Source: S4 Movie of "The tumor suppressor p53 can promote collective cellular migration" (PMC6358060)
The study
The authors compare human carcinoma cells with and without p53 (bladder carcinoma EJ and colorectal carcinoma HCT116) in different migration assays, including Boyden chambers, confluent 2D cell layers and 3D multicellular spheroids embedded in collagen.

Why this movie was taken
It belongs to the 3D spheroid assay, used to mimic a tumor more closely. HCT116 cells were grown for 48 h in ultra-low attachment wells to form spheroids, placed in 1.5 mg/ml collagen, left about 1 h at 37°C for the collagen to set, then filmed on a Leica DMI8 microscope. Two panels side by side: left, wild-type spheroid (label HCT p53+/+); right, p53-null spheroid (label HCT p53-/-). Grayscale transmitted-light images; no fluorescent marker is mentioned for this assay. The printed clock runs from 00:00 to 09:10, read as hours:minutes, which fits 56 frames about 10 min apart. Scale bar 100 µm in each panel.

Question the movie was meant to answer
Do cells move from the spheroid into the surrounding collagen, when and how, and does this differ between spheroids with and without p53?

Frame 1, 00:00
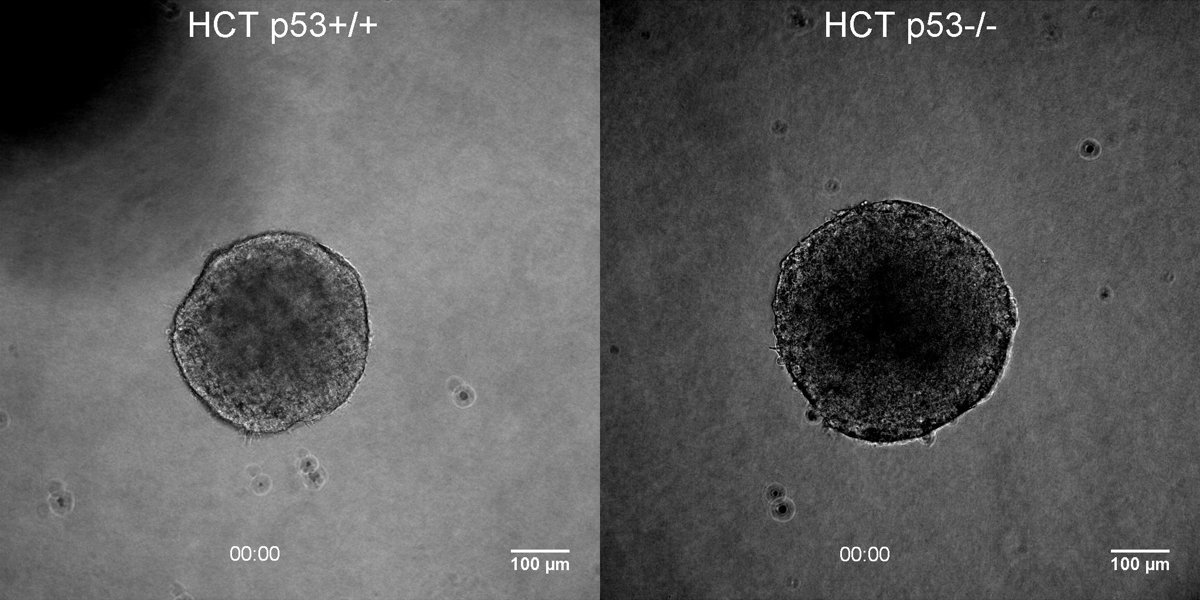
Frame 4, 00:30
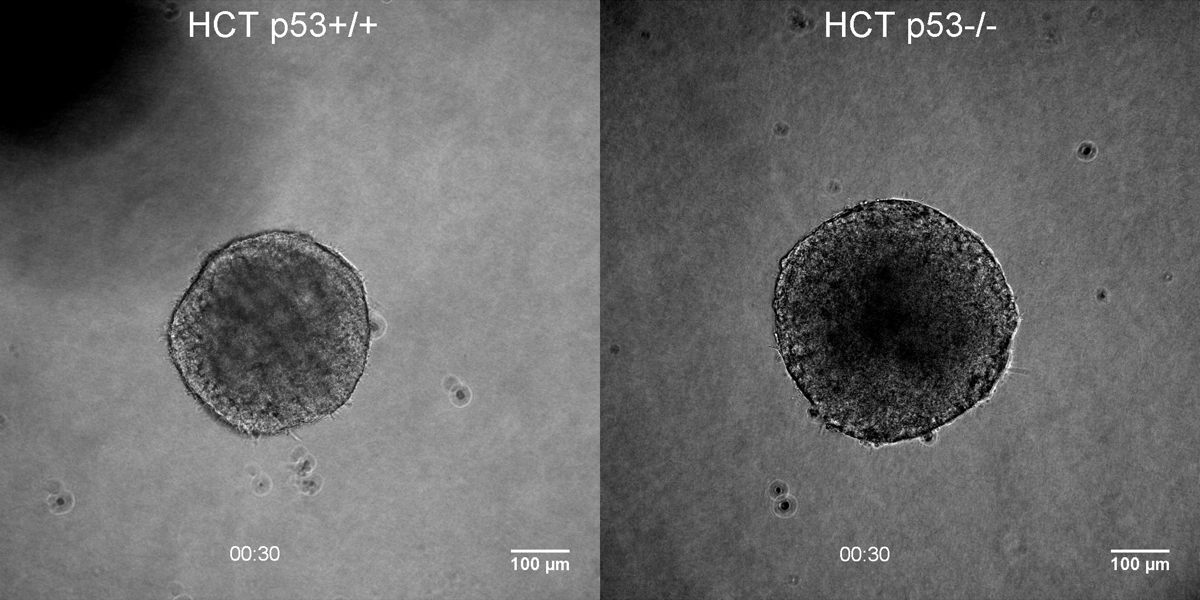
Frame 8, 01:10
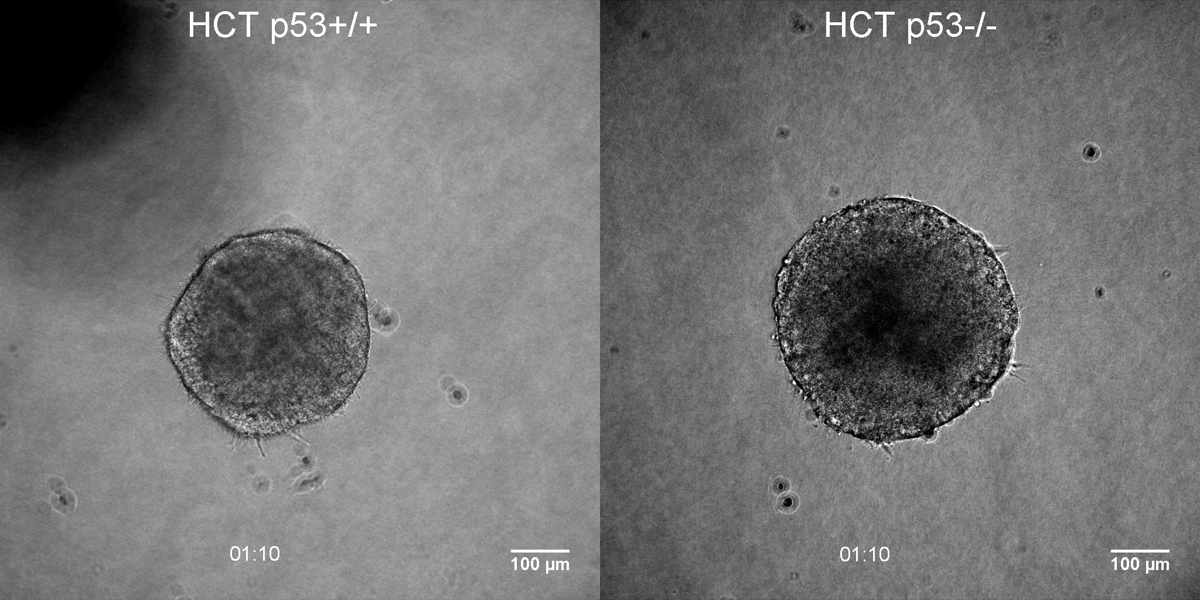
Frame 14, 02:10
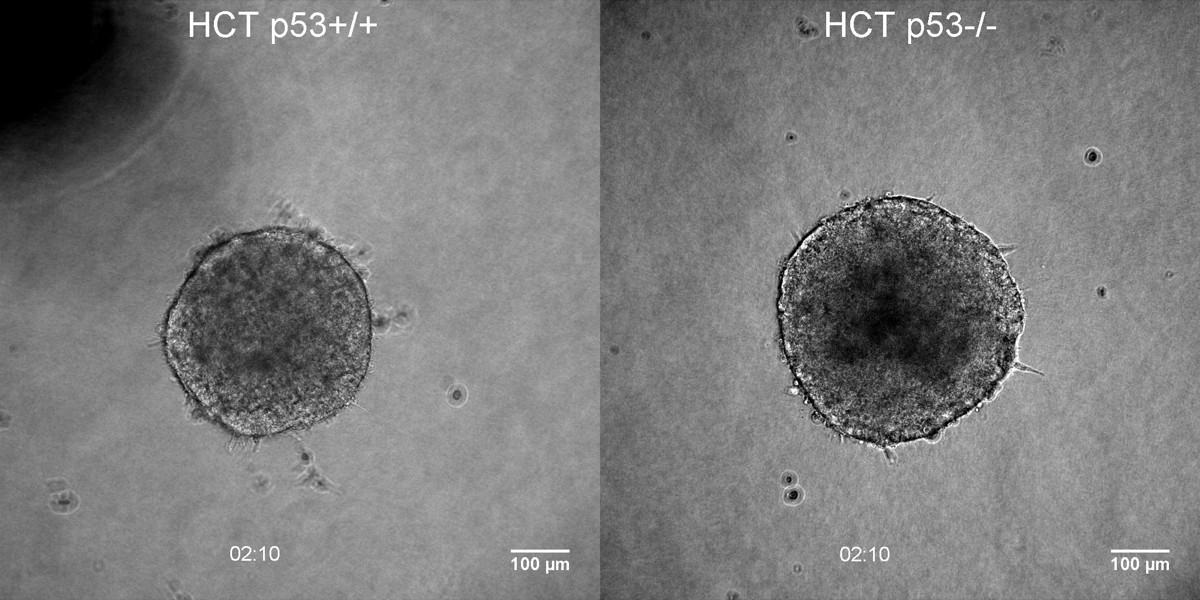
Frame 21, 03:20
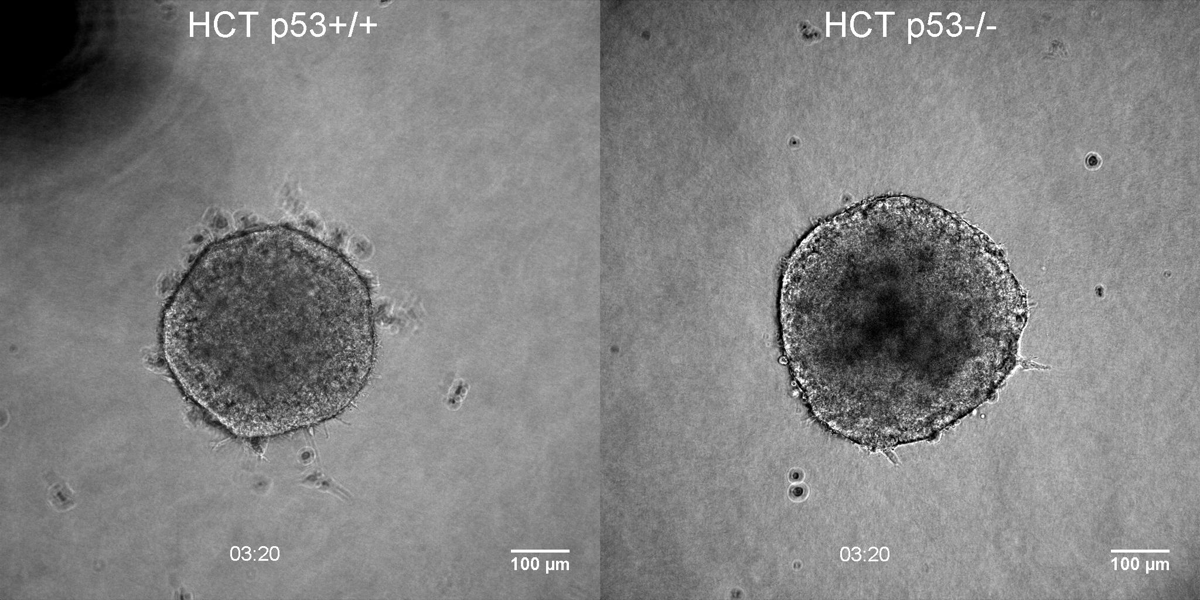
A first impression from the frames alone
The rim sectors with the most persistent spikes are not the first to release cells. Seen: the wild-type lower rim bears the longest early spikes and a dense fan of them from about 03:40 to 05:10. The lower-right rim keeps spikes from about 02:20 and a straight one of about 60 µm from 06:20 that retracts with no cell following. The first bulges and most early escapes come instead from the upper rim and the right side, often as rounded, lobed bodies. The p53-null rim, which is mostly spikes, hardly releases cells. Inference: spikes may mark cells anchored to both matrix and mass, with release depending on another, rounder and more contractile exit. That would link the difference between sectors to the difference between genotypes. Limit: many escaping cells are out of the focal plane, so their own early protrusions could have been missed, and some spikes were seen on the upper rim too.

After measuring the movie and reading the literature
Rim spikes do not mark cells held back
In one p53-normal colon cancer spheroid the bottom edge has the longest early spikes and mostly lets cells out hours later than the top, but short spikes are about as common at the top just before its cells leave, so the movie gives no sign that spikes hold cells back.

The tests that matter most cannot be run on this movie: there is one wild-type spheroid, one focal plane and no perturbation, so anchoring, pulling and the cause of the release order are all untested. What can be tested is whether spiky places release cells later.

The order of release is real. With the rim traced and unrolled, bodies appear at the right edge by frame 4 and on most of the upper arc by frames 13-24, while most lower bins release at frame 32 or later. A lower-left cell breaks the pattern, reaching out at frames 14-18 before drawing back. The bottom rim also has the longest early spikes, 1.06 against 0.15 per 100 µm in the 24-38 µm band in frames 8-10, though this reverses in frames 11-12.

Beyond that the contrast fades. Short spikes are about as dense above as below, 3.4 and 3.7 per 100 µm, and sparser at the lower right, 2.5. Early spikes do not predict onset in any band (all p>=0.07, 26-32 bins). Just before release, 18-23 of 24-28 bins have more short spikes than matched quiet bins, but p ranges from 0.030 to 0.133, many settings were tried and some signal may be halo. Long spikes show no link either way, and strict middle-band counts five frames ahead fall below control. I therefore claim only that a negative link is not seen.

Of six early exit sites viewed, three had spikes there first, one had a spike nearby that vanished before the body came out, one had none clear and one was too blurred. At the two persistent spike sites a body appeared at both and was free at one, so 'no cell following' is too strong. Blur of upper escapees helps make exits look spike-free, but focus does not explain the longer bottom spikes, as that rim is less sharp.

The genotype link is not supported. The null rim is spiky and releases little, yet in the one EJ movie the spiky p53-on spheroid releases freely. Published filopodia differences (PMC4673205) and 2.5-fold E-cadherin in null HCT116 (Fig 4) offer a simpler, also untested, account.

The source paper reports reduced escape in null spheroids; the passages read do not mention spikes or sectors, and Fig 6A shows spike-like structures inside the null outline. Thin protrusions that extend and retract before spheroid invasion are known (PMC10605924). What is left is a sector comparison in one spheroid, without a clear effect.

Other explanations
1. Spikes anchor, a rounder exit releases (first reader). For: long bottom spikes and late bottom release; null rim spiky with few exits; rounded right-side exit; at 2 sites the spike goes before a body shows. Against: no negative spike-onset correlation, pre-release short spikes not reduced in any setting at 1 frame, spiky EJ p53-on spheroid releases freely. About 12%.
2. Focus and depth. For: out-of-focus halos of upper escapees, so their spikes are under-seen; sharpness uneven. Against: the bottom rim is not sharper: 15.3-23.3 at 240-300° v 22.7-31.5 at 90-150°, frames 3-15, so focus does not explain the longer bottom spikes. About 40% as a partial cause of 'spike-free' exits, 10% alone.
3. Genotype effects apart from anchoring: longer filopodia and fascin in p53-null HCT116 (PMC4673205) and 2.5-fold E-cadherin (Fig 4) could give a spiky rim and less exit separately. Concerns genotypes only; untested here. About 50% for that part.

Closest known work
Nearest: PMC10605924 (opened in passages): cancer spheroids in collagen send out thin 30-100 µm protrusions before invasion, extending and retracting at 21-25 µm/h, and pull cells out by myosin II. Same: thin dynamic rim protrusions before exit. Differs: other lines, basement-membrane coat, no sector timing. Left as new: only sector-by-sector timing in one HCT116 spheroid, with no clear effect.
PMC4673205 (opened in passages): more and longer filopodia in HCT116 p53-/- than +/+, p53 suppressing fascin. Same cells and direction; 2D, and filopodia read as pro-invasive.
PMC11053316 (opened in passages): colorectal spheroids in 1.5 mg/ml collagen, actin nucleators in invasive protrusions and leader cells; HCT116 called non-invasive without TGF-β.
PMC8394122 (abstract only): microspikes as precursors of invasive protrusions.
PMC3443221 (abstract only): spear-like versus bleb structures in mesenchymal and amoeboid motility.

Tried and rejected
Wrong-centre rim trace discarded, script crash, redone. 20° sector counts rejected because cell halos raise them. A check excluded 250-310°, which contains the bottom spike cluster; repeated with 250-280° in and three length bands. My earlier idea that bottom spikes look longer because they are in better focus is withdrawn: the bottom rim is less sharp. WT v null density not relied on: null far-field control gives about 13 false peaks per frame at the low threshold against 0.17 for WT. Round bodies at null lower-left spikes not identified.

